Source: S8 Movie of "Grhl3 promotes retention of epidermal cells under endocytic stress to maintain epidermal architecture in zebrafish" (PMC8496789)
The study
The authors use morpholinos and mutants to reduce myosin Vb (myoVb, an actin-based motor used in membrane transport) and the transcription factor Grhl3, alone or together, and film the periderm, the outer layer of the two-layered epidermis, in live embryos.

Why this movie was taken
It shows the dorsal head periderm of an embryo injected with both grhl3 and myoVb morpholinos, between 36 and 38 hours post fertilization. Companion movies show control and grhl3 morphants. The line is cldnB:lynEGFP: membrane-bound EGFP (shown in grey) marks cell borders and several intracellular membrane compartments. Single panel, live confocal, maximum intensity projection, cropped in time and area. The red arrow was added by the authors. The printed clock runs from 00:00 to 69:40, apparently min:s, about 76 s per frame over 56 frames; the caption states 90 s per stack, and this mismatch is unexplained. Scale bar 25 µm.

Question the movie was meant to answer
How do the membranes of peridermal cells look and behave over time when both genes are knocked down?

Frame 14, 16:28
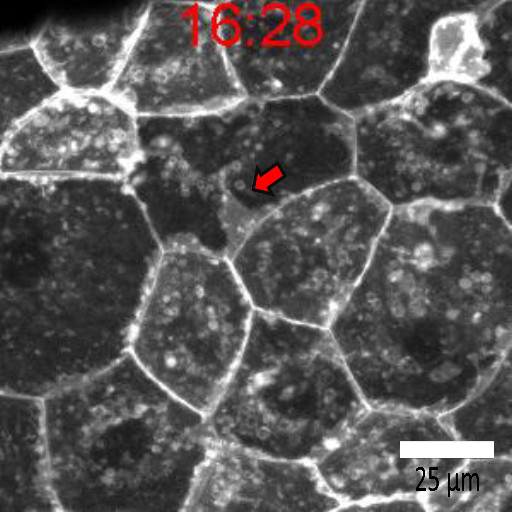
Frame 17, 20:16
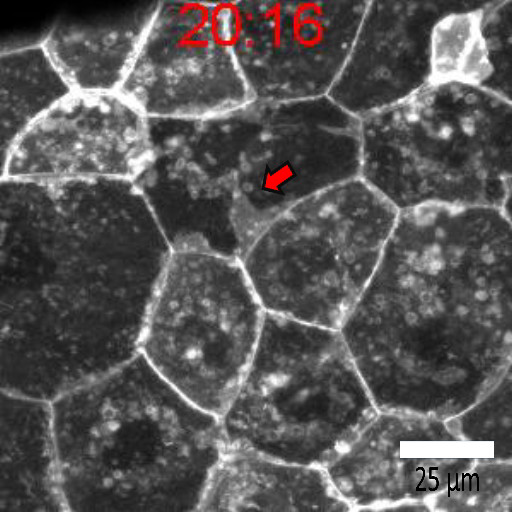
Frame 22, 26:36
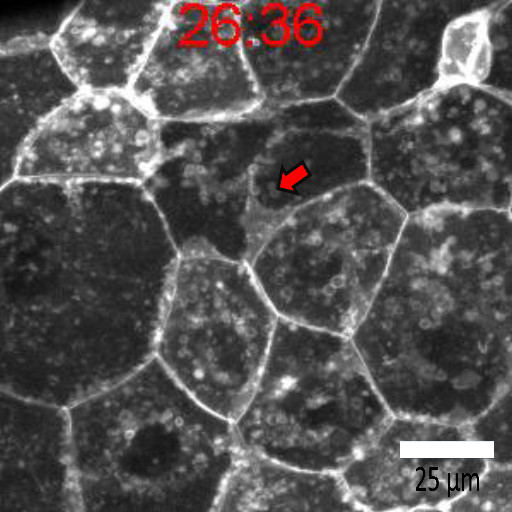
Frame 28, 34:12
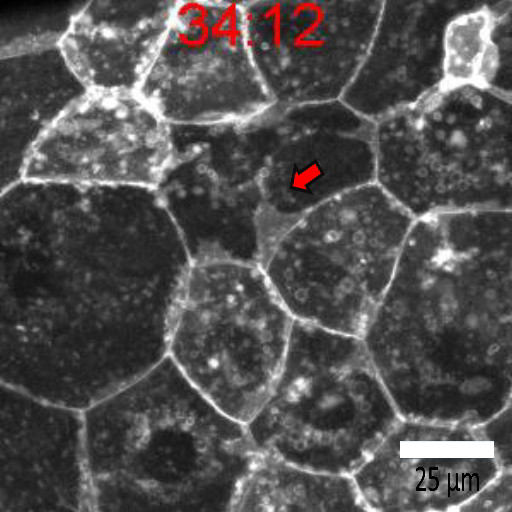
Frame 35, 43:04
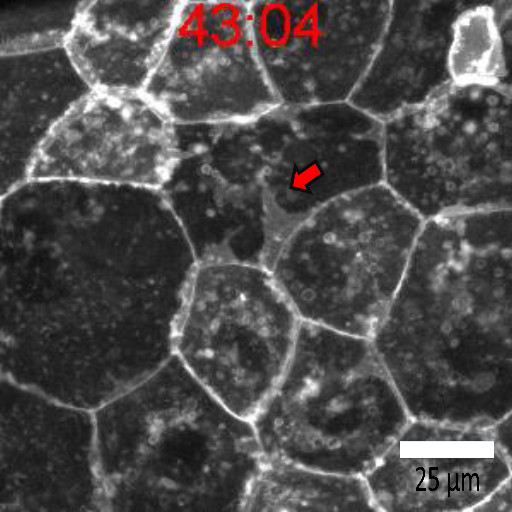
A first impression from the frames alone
A ragged membrane patch lies inside the dark cell with no clear link to a border, and several protrusions point at it. Seen: beyond the wedge tip there is not only a group of rings but also a diffuse, irregular grey patch several micrometres across, clearest around 35:28-46:52, with lobed edges that change between frames. The wedge thread ends at or near it, the long strand curves toward it, and the second wedge's thin thread at 49:24 is aimed toward it. Inference: it may be the distal part of the wedge sheet, a patch of ruffled or tubulated endosomal membrane, or part of another cell under the periderm (basal keratinocyte, leukocyte, emerging ionocyte). A shared target would explain why protrusions from separate cells converge and why their tips seem held. The notes treat these tips separately and the patch only as vesicles.

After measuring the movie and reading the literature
Grey patch is probably vesicles beside the nucleus
In one cell, the ragged grey patch that neighbouring cells seem to reach for is most likely the cell's own cluster of membrane vesicles beside its nucleus, a known effect of losing myosin Vb, and the best-defined neighbouring thread mostly aims past it.

The tests that would settle this (single z-planes, nuclear and endosome markers, mosaic label) cannot be run on this projection, and the automatic ring counter failed its control. All that follows concerns one patch in one cell.

In this double-knockdown embryo a dark peridermal cell contains a ragged grey patch beyond the arrowed wedge. The first reader asked whether it is a separate structure at which several neighbours' protrusions aim.

The patch is real, about twice as bright as nearby cytoplasm in 12 of 12 sampled frames. It is present from the start, about forty minutes before the second wedge's thread appears. It is not isolated: in projection it joins ring-shaped vesicles on the left and the wedge thread on the right.

Its position suggests what it is. It lies at the lower edge of a dark oval as large as the presumed nuclei of neighbours, and shows small rings by eye in at least 6 of 24 enlarged frames. Four of four other profiled cells also brighten round a dark oval; four of four control cells show only a thin halo, 1.1-1.3-fold. Some measurements go against this. The oval moved 17 pixels and the patch only 9, so they do not move as one; the side holding the patch is no brighter than other sides, although those are contaminated by border and wedge; and its texture is only slightly rougher than the wedge's. Part of the patch may therefore be wedge membrane.

The convergence is weaker than reported. Extended to the patch's height, the second thread passes to its right in 12 of 16 frames, toward the arrowed wedge or the gap beside it, and often closes an arch with that wedge. In frames 41-47, however, its ridge does reach the patch's corner. The long strand curves round the oval. Flat cells overlapping in projection could give this picture without a shared target; this is inference.

The source paper reports perinuclear endosomes without myosin Vb and abundant basolateral projections in double morphants. Its Fig S3D' seems to show this very cell, wedges marked, with separate rings at the patch; Figs 4-7 and S4 do not show it. The nearest earlier paper, PMC4169241, describes perinuclear endosomal and lysosomal vesicles in the same line and knockdown.

I read the patch as the dark cell's own perinuclear vesicle cluster (about 80%), a known effect, overlapped or skirted by neighbours' projections. What remains new is an overlap in one cell, of unproven meaning.

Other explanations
1. Distal part of the arrowed wedge sheet, about 0.12. For: no gap in projection, small texture difference, incomplete co-movement with the oval. Against: rings and lobes, while the wedge is smooth and sharp-edged. Some mixing at the right edge is likely. 
2. Ruffled or tubulated endosomal membrane: a variant of the best explanation; rings are seen, tubules are not resolved. 
3. Another cell beneath (basal keratinocyte, leukocyte, ionocyte), about 0.05. Against: no closed outline and it stays in the same region for about 70 min. Not tested by marker or depth. 
4. Shared target that attracts or holds protrusions, about 0.05. Against: thread aims past the patch in 12 of 16 frames, strand goes round the oval. For: ridge reaches the patch's corner in frames 41-47. 
5. Shared geometry, with protrusions under the cell deflected by a bulging nucleus: possible, untested without z. 
Rivals 4 and 5 concern the pointing, not the identity of the patch.

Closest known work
PMC4169241 (opened, passages), nearest: myoVb morphants in the same cldnB:lynEGFP line accumulate vesicles from 24 hpf, with more Rab5, Rab11 and Rab7 endosomes, Lamp1 lysosomes near the nucleus and large perinuclear Dextran-positive vesicles. Same: reporter, tissue, knockdown, place in the cell. Differs: no grhl3 knockdown; neighbours' protrusions over the cluster not described in the passages read. Left as new: only the overlap in one cell, which has no demonstrated meaning. 
PMC8496789 (source, opened, passages): same vesicles and projections, not linked to each other. 
PMC2700972 (opened, passages): basal protrusions of zebrafish EVL cells in tight contact with the basal side of neighbours; similar kind of protrusion, earlier stage, another gene. 
PMC7810754 (search abstract only, not opened): basal lamellipodia under a dying cell; no extrusion of the dark cell is seen here.

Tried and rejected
Automated ring count: failed its control; wedge sheet 2.62 and dark lobe 2.16 per 100 um2 against patch 2.54 and a known vesicle field 3.05. Temporal texture persistence: failed; empty cytoplasm gave 0.65, patch 0.66. Unconstrained nucleus tracking: jumped to the right lobe in sampled frames 21-31; replaced by a disc template. Minimax link to the second wedge: invalid through masking; replaced by ridge tracing. Constant patch-oval distance as proof of co-movement: weakened by the wider window. Sector profiles: contaminated by border, arrow and wedge, and not in favour of a bright cuff at the patch.

